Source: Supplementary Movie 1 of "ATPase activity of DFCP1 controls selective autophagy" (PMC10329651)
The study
The authors ask what the protein DFCP1 does in autophagy. DFCP1 is widely used as a marker of omegasomes, specialised regions of the endoplasmic reticulum where autophagosomes assemble. They film human U2OS cells in which endogenous DFCP1 was knocked out and replaced by tagged wild-type or mutant DFCP1.

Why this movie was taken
It is the reference example with wild-type DFCP1. The knockout cells stably express low levels of mNeonGreen-DFCP1 wild type (green, omegasome marker) and mCherry-p62 (magenta, an autophagy cargo adaptor used as an autophagosome marker). They were starved in EBSS for about 15 min, then filmed live in EBSS. Three stacked panels show the same small field: top, both colours together (not labelled, evidently the merge); middle, mNG-DFCP1; bottom, mCh-p62. One frame every 2 s; the printed clock (min:s) runs from 00:00 to 03:46. Scale bar 1 µm. The figure legend mentions SoRa super-resolution imaging, the methods a Deltavision OMX; which was used here is unsure.

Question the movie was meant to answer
How do the DFCP1 and p62 signals change over time in shape, size, brightness and position relative to each other?

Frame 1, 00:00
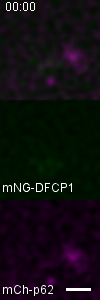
Starved U2OS cells build autophagosomes to digest their own contents. In other work, amino-acid loss relieves mTORC1 inhibition of the ULK1 complex, VPS34 then makes PI3P on specialised ER, and DFCP1 binds this lipid through its FYVE domains, marking an omegasome. A phagophore grows within or beside that platform, fed by lipid transfer and LC3 conjugation, then closes and leaves. DFCP1 also binds and hydrolyses ATP [PMC9881219], so the replacement cells can test whether that activity matters; this wild-type movie sets the normal course. p62 binds ubiquitinated cargo, self-assembles into condensates and attaches to LC3 on the phagophore, so its signal reports cargo, and only by inference an autophagosome.

About 15 minutes into starvation, this patch of cytoplasm, roughly 4 µm across, has cargo but no clear omegasome. p62 is already concentrated in two places, a larger diffuse body and a smaller compact punctum about 1.3 µm away, above a weak cytosolic pool. DFCP1 shows only a faint, diffuse haze, nearer the smaller punctum, with no spot or ring. That haze is weak but stands clear of the noise, so it could be DFCP1 on ER or early recruitment. Whether either p62 body already carries a membrane cannot be told, nor which one, if any, an omegasome will engage.

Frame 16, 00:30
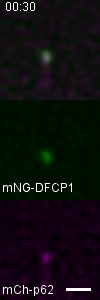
An omegasome has probably begun to assemble here, and p62 is now concentrated at the same place. DFCP1 gathers as a weak, irregular patch by 00:04, wavers until about 00:20, then condenses by 00:24 into a spot under half a micrometre across that is brighter at 00:30. This favours early recruitment as the meaning of the opening haze. PI3P made on the local ER would capture DFCP1 through its FYVE domains, but the lipid is not imaged, and movement into focus could explain part of the sharpening.

The larger p62 body lies next to the DFCP1 patch at 00:02 to 00:04, then moves off by about 0.8 µm within 2 s, reaches the field's edge by 00:06 to 00:08 and is gone at 00:10. It therefore travels away rather than being degraded, and is not the cargo this omegasome keeps. A smaller p62 punctum is beside the DFCP1 patch at 00:08 to 00:10 but is not visible at 00:12; weak p62 overlaps DFCP1 from 00:16, and both strengthen together after 00:20. Whether that punctum docked or p62 accumulated afresh is unclear. The overlap fits cargo capture by a nascent phagophore, but DFCP1 shows no ring yet, and no membrane is labelled.

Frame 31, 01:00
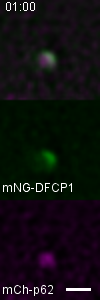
The omegasome is widening from a spot into a curved platform around the p62 body, the first shape here that looks like a cup holding cargo. DFCP1 and p62 largely overlapped at 00:30, but by 00:40 DFCP1 lies to one side. It blurs at 00:44, sharpens into a short bright bar by 00:50, and by 00:56 forms an arc with a faint extension partway round p62. At 01:00 it is a crescent about 0.7 µm across, with p62 in its hollow.

New PI3P along the ER probably lets DFCP1 spread, while a phagophore, unlabelled here, may grow between this platform and the cargo. The p62 body also broadens, to roughly 0.6 µm, consistent with more p62 joining through self-assembly or LC3 binding. The one-sided arc could be a partial platform or a tilted ring seen partly in focus; the dip at 00:44 is probably focus or movement, since both markers fade together and recover within seconds.

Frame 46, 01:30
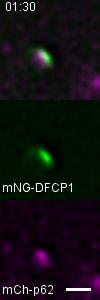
The omegasome holds its cargo and gathers more DFCP1: the total DFCP1 signal roughly doubles between 01:00 and 01:30, and p62 rises by about half, while the two stay paired as they shift and tilt together. That pairing suggests a physical link rather than chance overlap. DFCP1 forms its clearest crescent yet at 01:04 to 01:10, with p62 in the hollow. It dims and blurs at 01:16, 01:20 and, less, 01:24 but is sharp again in the frames between, and by 01:30 is a brighter bar about 0.7 µm long on the same side of p62. A faint DFCP1 arc now runs from one end of the bar over the cargo.

That arc favours a tilted ring or cup over an isolated patch, since a curved platform seen edge-on would look like a bright bar, though no full ring is resolved. Dips that come and go every 2 s are probably tilt or focus, but the rise across the whole interval fits new DFCP1 binding to PI3P and more p62 joining, unless the pair also moved steadily into focus. The phagophore presumably keeps growing between them, unseen. A separate p62 body enters at the field's edge without DFCP1, so p62 clustering alone does not imply an omegasome.

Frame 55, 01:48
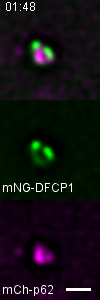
The omegasome now wraps its cargo as an uneven ring, the clearest sign yet that the platform surrounds p62 rather than only flanking it. The DFCP1 bar lengthens into a crescent by 01:36, bends around the end of the p62 body by 01:42, and shows a faint inner arc at 01:44. By 01:46 that arc joins two bright DFCP1 patches into a ring, still present at 01:48 and roughly 1.1 by 0.85 µm. This supports the tilted ring or cup suggested earlier; the ring could have extended along the ER, rotated into view, or both.

The gap between the patches widens from 01:44, so DFCP1 is probably redistributing, perhaps onto PI3P-rich ER or by self-association, though tilt could also create two bright sides. p62 fills the ring, and its total signal about doubles from 01:30, consistent with cargo accumulating inside a growing phagophore, which remains unlabelled; better focus may contribute. A faint p62 punctum comes nearer but has not visibly joined.

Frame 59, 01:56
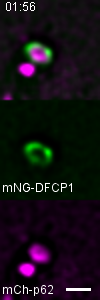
The omegasome is now a closed, fairly stable ring around its cargo. By 01:50 DFCP1 bridges the two bright patches, and the ring persists through 01:56, widening only slightly, by about 0.1 µm to roughly 1.2 µm along its long axis. The gap noted at 01:48 was therefore transient, more likely tilt or uneven DFCP1 than lasting redistribution. The widening could reflect DFCP1 spreading on PI3P-rich ER as an unseen phagophore expands inside, or the ring turning face-on.

p62 stays within the ring and briefly shows a dim centre at 01:54. That could mean p62 lies along an inner membrane or the surface of its cargo, but the hollow is less clear two seconds later.

At 01:56 a bright, compact p62 body appears beside the ring without DFCP1. Its arrival within one frame points to rapid transport or movement into focus, not local assembly. It may be a free condensate or an autophagosome that has lost DFCP1, and contact does not yet show docking.

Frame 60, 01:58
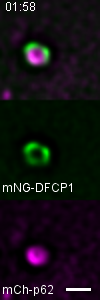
The omegasome keeps its closed ring around the cargo, while the compact p62 body that appeared beside it at 01:56 is gone within 2 s. That is too fast for degradation, so the body most likely moved on or left focus, which makes 01:56 look like a brief encounter. Merging is unlikely: the visitor carried more than half as much p62 as the enclosed cargo, yet the cargo's total p62 is the same at 01:58 as at 01:54. The enclosed p62 is brighter on the side where the visitor lay, but that side was already brighter at 01:56, and clipping of the brightest signal leaves room only for a small transfer.

The DFCP1 ring is rounder, about 1.1 µm across, with a clearer hollow. Since its long axis has shortened slightly, the earlier widening was probably partly tilt rather than steady growth. p62 again has a dim spot, off-centre and close to the DFCP1 hollow. Its return after 01:54 modestly strengthens the idea that p62 coats an inner membrane or cargo surface, though uneven packing would look similar.

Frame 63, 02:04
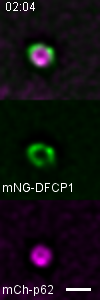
The omegasome and its cargo now look like two nested shells. A DFCP1 ring of steady size, about 1.1 µm, surrounds a p62 body about 0.8 to 0.9 µm across that has a dim centre of its own. At 02:00 and 02:02 p62 forms a thick C, weakest toward the gap between the two bright DFCP1 patches. By 02:04 it is a more even, complete ring with little change in total signal, its hollow nearly aligned with that of DFCP1.

The dim region lasts through every frame since 01:58, so noise is now unlikely, and p62 probably coats an inner phagophore membrane or a cargo surface. A hollow condensate could look the same. The C became a ring within 2 s, which fits a slight rotation or focus change better than phagophore closure, and the unlabelled membrane cannot settle this.

DFCP1 also evens out on one side while thinning to a faint gap on another. Such brief gaps have come and gone before, so this is not yet evidence of disassembly.

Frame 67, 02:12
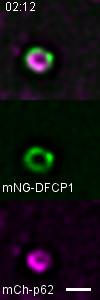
The omegasome keeps its closed ring around the cargo, so the faint DFCP1 gap at 02:04 was not disassembly: it fills by 02:06 and stays filled, with the ring still roughly 1.1 to 1.2 µm across. DFCP1 remains uneven, however. One patch persists in every frame and by 02:10 to 02:12 is a compact knob bulging slightly outward. It could be a PI3P-rich spot, a place where the ring meets the parent ER, or a curved part of the ring seen edge-on; neither ER nor PI3P is labelled.

p62 alternates between a C and a ring, most evenly hollow at 02:08, while its dim region persists. This supports a p62 shell over random uneven packing, though a hollow condensate still fits. By 02:12 p62 is weakest on the side facing the DFCP1 knob. A phagophore opening there is possible, but the earlier flips favour tilt. The two shells drift together, consistent with a physical link. A faint p62 punctum nearby shows no docking.

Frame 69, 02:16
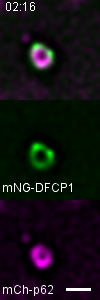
The omegasome stays closed around its cargo, but its DFCP1 becomes more unevenly spread. While the earlier knob persists, a broad DFCP1 arc on the neighbouring stretch of the ring brightens at 02:14 and narrows into a second compact patch by 02:16, with a thinner, flattened link between the two. DFCP1 may be concentrating on PI3P-rich ER or at contacts with the parent ER, though tilt could create both patches. The ring also narrows from about 1.2 to 1.0 µm in one direction while hardly changing in the other, which fits rotation better than shrinkage.

p62 opens into a C at 02:14, with its notch facing the link between the patches, then looks like a ring again by 02:16. The C at 02:00 to 02:02 faced the same kind of gap, so the pair may be polarised, with DFCP1 densest near the thinnest p62. A phagophore mouth there remains a guess, since no membrane is labelled. A small p62 punctum stays nearby, without DFCP1 or visible docking.

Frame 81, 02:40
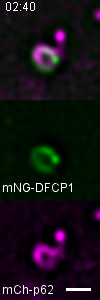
The omegasome keeps its closed DFCP1 ring until about 02:32, then loses signal unevenly: the side opposite the knob fades by 02:36, and by 02:40 most of the ring is dim while the knob stays bright. The ring remains about 1.1 to 1.2 µm across and p62 stays bright, so selective DFCP1 release is possible, perhaps as PI3P falls. Tilt or defocus could also do this, and earlier dips recovered.

The second patch noted at 02:16 spreads back into a broad arc, leaving the knob as the only lasting hotspot, possibly a contact with the parent ER. p62 becomes a more evenly hollow shell, usually brightest away from the knob, which supports a persistent polarity.

By 02:40 a compact p62 body lies nearby without DFCP1, with a faint p62 bridge reaching the shell close to the knob. Cargo could be joining or being pulled away, or a separate structure could be passing; one frame cannot give the direction or show fusion.

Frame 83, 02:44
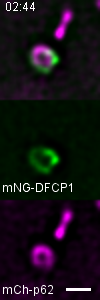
The omegasome still encloses its cargo, and its meeting with the compact p62 body ends without a visible merger. That body moves about 0.3 µm closer by 02:42, where a short p62 bridge joins it to the shell beside the DFCP1 knob; by 02:44 the bridge is gone and a gap has opened. The shell's total p62 is within about 6% of its level at 02:38, before the visit, so no large exchange is seen; brief tethering is possible, as is a chance pass with overlapping signals.

By 02:44 the p62 visitor is a dumbbell just over 1 µm long. It carries about twice the p62 of the single body two seconds earlier, which fits two bodies meeting, or one caught twice while moving, better than one body stretched. The shell remains a complete ring, so wholesale extraction of its cargo is unlikely.

DFCP1 brightens around the knob while the opposite side stays dim but visible. This weakens the idea of general release and fits redistribution, perhaps toward PI3P-rich ER, though tilt remains possible. p62 again is weaker near the knob, extending the pair's polarity.

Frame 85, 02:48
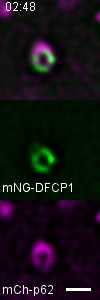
The omegasome still holds its cargo, but ring and p62 shell no longer sit as concentrically. By 02:48 the DFCP1 ring has narrowed from about 1.2 to 1.0 µm, while the p62 shell has lengthened to about 1.2 µm, its brightest end projecting past the ring under only a faint DFCP1 haze. In other work, finished autophagosomes leave their omegasome, so this offset could be an early exit. A cup tilting so that ring and cargo lie at different depths would look the same, and the two hollows still overlap.

The DFCP1 side opposite the knob, dim through 02:46, is bright again by 02:48, which argues against the selective release considered at 02:40. A small gap now lies beside the knob, like earlier ones that closed.

The p62 dumbbell is gone by 02:46, leaving a faint punctum near the shell and a body farther out. It may have split or left focus, with no visible merger.

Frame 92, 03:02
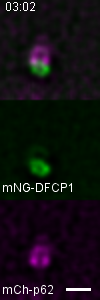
The cargo-bearing p62 structure is now moving out of the omegasome while the DFCP1 ring contracts, so the early exit suggested at 02:48 looks more likely. Their centres drift apart from about 0.2 to 0.45 µm, mostly after 02:52, until p62 sits largely beside the ring with only its base overlapping at 03:02. Over the same period, DFCP1 shrinks from about 1.0 µm across to 0.7 to 0.8 µm, and its hollow almost fills. The ring also loses about a third of its total DFCP1 signal, so release of DFCP1 probably accompanies contraction; p62 falls by a quarter too, so focus or bleaching may explain part of it.

The separation persists from frame to frame, unlike earlier wobbles, though a tilting pair could still contribute. At 02:58 p62 tapers into the ring, as if part of it were still held there. DFCP1's ATP-driven activity may help constrict this neck, but that is a guess; closure and scission need a membrane label.

A faint DFCP1 arc still traces the p62 shell, so separation is incomplete. The gap beside the knob closes by 03:00, and p62 does not leave toward it, which weakens the earlier guess of a phagophore mouth there.

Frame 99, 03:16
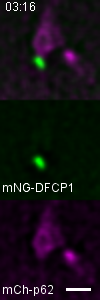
The omegasome collapses to a compact remnant as the p62 structure leaves it, now the strongest sign of autophagosome release. The DFCP1 ring stays about 0.7 to 0.8 µm across until 03:06, loses its hollow by 03:08, and becomes a brighter spot roughly 0.55 by 0.35 µm at 03:16. The spot's peak rises while its total signal falls by about a quarter from 03:02, so DFCP1 is probably both crowded together and partly released. ATP-driven constriction would fit but is untested here.

A faint DFCP1 ring over the p62 shell persists from 03:04 through 03:14, and a weaker trace remains at 03:16, consistent with slow PI3P loss or DFCP1 release rather than a sudden one. Bleed-through is unlikely, since the brighter p62 visitor gives no DFCP1 signal.

The centres separate to about 0.9 to 1.0 µm, leaving p62 barely touching the spot. The shell dims, then within 2 s stretches into a taper pointing away from DFCP1. Pulling along microtubules is possible, but movement during acquisition could produce that shape. The visitor, which entered by 03:12, shows no docking, and neither closure nor scission is resolved.

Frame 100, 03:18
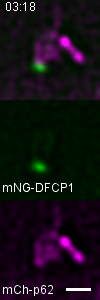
The release stalls rather than completing: the p62 structure is still attached to, or resting against, the DFCP1 remnant. Its taper has mostly gone, leaving a faint strand, and the body has relaxed into an irregular shape with a p62-rich foot overlapping the edge of the DFCP1 spot. The centres, about 0.9 µm apart at 03:16, are now nearer 0.7 to 0.8 µm. That recoil would fit an elastic tether, perhaps residual membrane contact with the ER, though rotation could also do it. "Barely touching" at 03:16 therefore did not mark scission.

The DFCP1 spot dims and flattens, which may be further release or defocus; one frame cannot tell.

The p62 visitor becomes a bright dumbbell just over 1 µm long, its near lobe beside the shell. It resembles the 02:44 dumbbell, and a faint tail already lay along this axis, so one elongated or two-lobed structure tilting into focus is plausible, although movement during acquisition could duplicate a body. It shows no DFCP1 and no clear fusion.

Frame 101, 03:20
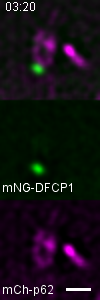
The p62 structure recovers its hollow shell while still touching the DFCP1 remnant, so the irregular shape at 03:18 was a passing distortion or tilt, not collapse of the cargo. The shell is now an uneven oval, elongated roughly along the line to the DFCP1 spot, as a tethered body under tension might be, though rotation or movement during acquisition would also fit. The p62-rich foot is gone, but the shell's base still meets the spot's edge. The centres are about 0.8 to 0.9 µm apart, so the recoil was small and may have been partly tilt; scission remains unproven.

The DFCP1 spot is brighter and compact again, which makes defocus the better reading of its dimming at 03:18 and leaves a stable remnant.

The p62 visitor retreats by 0.3 to 0.4 µm, opening a clear gap, without merging. Its far lobe fades into a tail, as tilt would produce. The shell is brightest on the visitor's side; p62 transfer is possible, but uneven packing is simpler.

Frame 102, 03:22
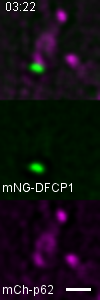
The p62 structure resumes pulling away from the DFCP1 remnant but is still held at its base. The hollow part of the shell shifts about 0.2 to 0.3 µm farther off, putting the centres roughly 1 µm apart, while a p62-rich foot stretches back to the edge of the DFCP1 spot. A foot was also there at 03:18, so its return favours a real neck or tether over a chance distortion, though no membrane is labelled. The DFCP1 spot stays bright and compact but flattens, perhaps under tension or by tilt.

A compact p62 body without DFCP1 appears about 1.2 µm beyond the shell, on the side away from the remnant, with faint p62 between them. Foot, shell and new body lie nearly in line, as they might along a microtubule. The shell's bright patch has gone, so p62 could have been pulled off it; the distance covered in 2 s is plausible for motor transport. Yet the visitor has also dimmed and lost its tail, so it may have split, or the new body may simply have entered focus.

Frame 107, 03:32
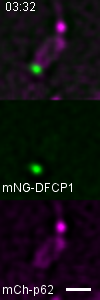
The DFCP1 remnant stays put as an anchor while compact p62 bodies repeatedly meet the p62 structure above it, and release has not progressed to visible detachment. The shell is an elongated oval about 1.5 to 1.8 µm long at 03:24 and a slanted, hollow oval of similar length at 03:32. Its base meets or nearly meets DFCP1 throughout, while the centres end about 0.9 µm apart, no farther than before. That fits a tethered structure that swings, perhaps pulled by motors.

At 03:24 the visitor from the side becomes a faint streak reaching the shell's base beside DFCP1, and it is gone by 03:26. That could be docking or a chance pass; the base already held a p62-rich foot before it arrived, so this is not clear delivery. The shell looks lobed at 03:26; at 03:28 a bright compact p62 body overlies its upper part, and at 03:30 one lies against its side, so overlap with moving bodies explains much of the apparent breakage better than real fragmentation.

The DFCP1 spot moves little but becomes rounder and smaller, about 0.4 to 0.5 µm, and loses about a fifth of its signal, consistent with slow loss or further compaction. A faint trace of DFCP1 still lies over the shell. At 03:26 a faint curved p62 thread links the shell to a compact body farther out, and by 03:32 a bright body sits at the shell's far tip with a thin tail beyond it; tethering is plausible, fusion unproven.

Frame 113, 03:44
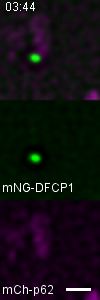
The p62 structure stays attached to, or resting against, the DFCP1 remnant while its free end swings, so release is still incomplete. From 03:34 to 03:42 the hollow shell, about 1.5 to 1.8 µm long, pivots upright about its DFCP1-marked base. It swings in the direction the compact p62 body is travelling as that body withdraws to about 2 µm from the tip. A faint p62 strand points from tip to body in several frames, reorienting as the body moves. That supports a flexible tether, perhaps a membrane tubule under motor pull, over chance alignment. The body leaves by 03:44 without fusing.

DFCP1 in the spot stays compact and bright, so the slow loss suggested at 03:32 does not continue there. The trace of DFCP1 over the shell, however, is detectable until about 03:36 to 03:38 and lost in background from 03:40, as if the last DFCP1 outside the spot had gone. The remnant also shifts about 0.45 µm, roughly half of it after 03:42, with p62 still at its edge, so it is a mobile attachment rather than a fixed anchor. By 03:44 the shell is dim and irregular, most likely through tilt or defocus; this is too abrupt to read as degradation.

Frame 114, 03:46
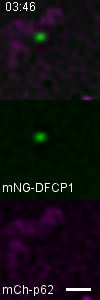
The DFCP1 remnant makes its largest single move yet as the movie ends, and the p62 shell can no longer be identified with confidence. DFCP1 shifts about 0.85 µm in 2 s, toward where the shell lay; a p62 body at the field's edge does not follow, so drift of the whole field is unlikely. The speed, about 0.4 µm/s, would fit motor transport or movement of the attached ER, though neither is labelled.

Only faint p62 patches remain. A hollow one about 1 µm beyond DFCP1 could be the shell carried along on its tether, but a gap now seems to separate them; others lie to one side. Final scission, or the shell tilting out of focus, could each explain this. DFCP1 also dims and softens, probably by defocus, since one frame cannot show release. The movie therefore supports a ring that contracts to a persistent spot as p62 emerges, while complete separation remains unproven.

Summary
In starved cells, DFCP1 binds PI3P on specialised ER, marking the omegasome where a phagophore grows around cargo clustered by p62 (known from other work [PMC9881219, PMC9562894]; neither lipid nor membrane is labelled here). At 00:00 p62 bodies are present but DFCP1 is only a haze. The larger p62 body leaves the field by 00:10. DFCP1 gathers into a spot with p62 by 00:24 to 00:30, spreads into a crescent by 00:56 to 01:10, and forms a ring by 01:46 to 01:50. That ring stays about 1.0 to 1.2 µm across for roughly a minute, while the enclosed p62 becomes a hollow shell (from about 01:58). From 02:48, and clearly after 02:52, p62 emerges sideways as the ring contracts, becoming a compact spot by 03:08 to 03:16. A faint DFCP1 trace lingers over the shell until about 03:38. The p62 structure then stretches and swings while touching that spot until about 03:44. This order fits omegasome expansion, constriction and autophagosome release. In other cells, phagophores are already closed or nearly closed while the omegasome is still large [PMC9562894], so closure may precede the contraction seen here. By 03:46 the shell can no longer be identified with confidence in this movie. Supplementary Movie 2 shows the same event a little longer: the p62 structure is again at the DFCP1 spot one frame later, so 03:46 was not lasting separation, and the spot fades from view about 24 s after this movie ends.

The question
The movie answers partly. The DFCP1 sequence is clear: haze (00:00), spot (00:30), crescent (01:04 to 01:10), ring (01:46 to 02:32), smaller ring (03:02), bright spot (03:16). p62 starts overlapping DFCP1, then fills the ring (01:56), becomes hollow (02:04, 02:40), and shifts from near-concentric to about 0.9 to 1.0 µm off-centre (03:16), with its edge still at DFCP1 (03:18). Both totals rise several-fold during assembly. DFCP1 peaks around 02:08 to 02:28, falls by about a third by 02:40, and by 03:16 is near a third of its peak, even though the spot looks bright; p62 falls more gently. Brightness is least certain, because tilt and focus repeatedly change it and the brightest signals are clipped from 01:30. Closure and scission are not shown, and one wild-type event cannot test the role of ATPase activity.

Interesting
1. The ring is polarised: a DFCP1 knob lasts from about 02:06 to beyond 02:40, and p62 is weaker there than on the opposite side in nearly every frame. It could be an ER contact or a PI3P-rich site. The knob is fairly certain, its meaning is not. Test: volumetric imaging with ER and PI3P markers, or correlative electron microscopy.

2. DFCP1 persists as a mobile spot at the base of the p62 structure (03:08 to 03:44), moving about 0.85 µm by 03:46. It could be a constricted neck or a residual ER tether. Persistence is clear; tethering is likely, since the longer clip shows the pair still together afterwards. A wild-type clip with LC3 (Supplementary Movie 3) also ends with a DFCP1 spot at one end of the LC3 structure, which then fades. Test: membrane and ER labels, ATPase-mutant DFCP1, and cutting the link by laser.

3. Bright p62 bodies without DFCP1 visit repeatedly (01:56, 02:40, 03:18, 03:24 to 03:32), sometimes joined to the shell by faint p62 strands. They could be condensates delivering cargo, or later autophagosomes. The visits are certain, but the shell gains no measurable p62 from those at 01:56 and 02:40, so exchange is speculative. Test: LC3 co-imaging, photoactivated p62, and microtubule depolymerisation.

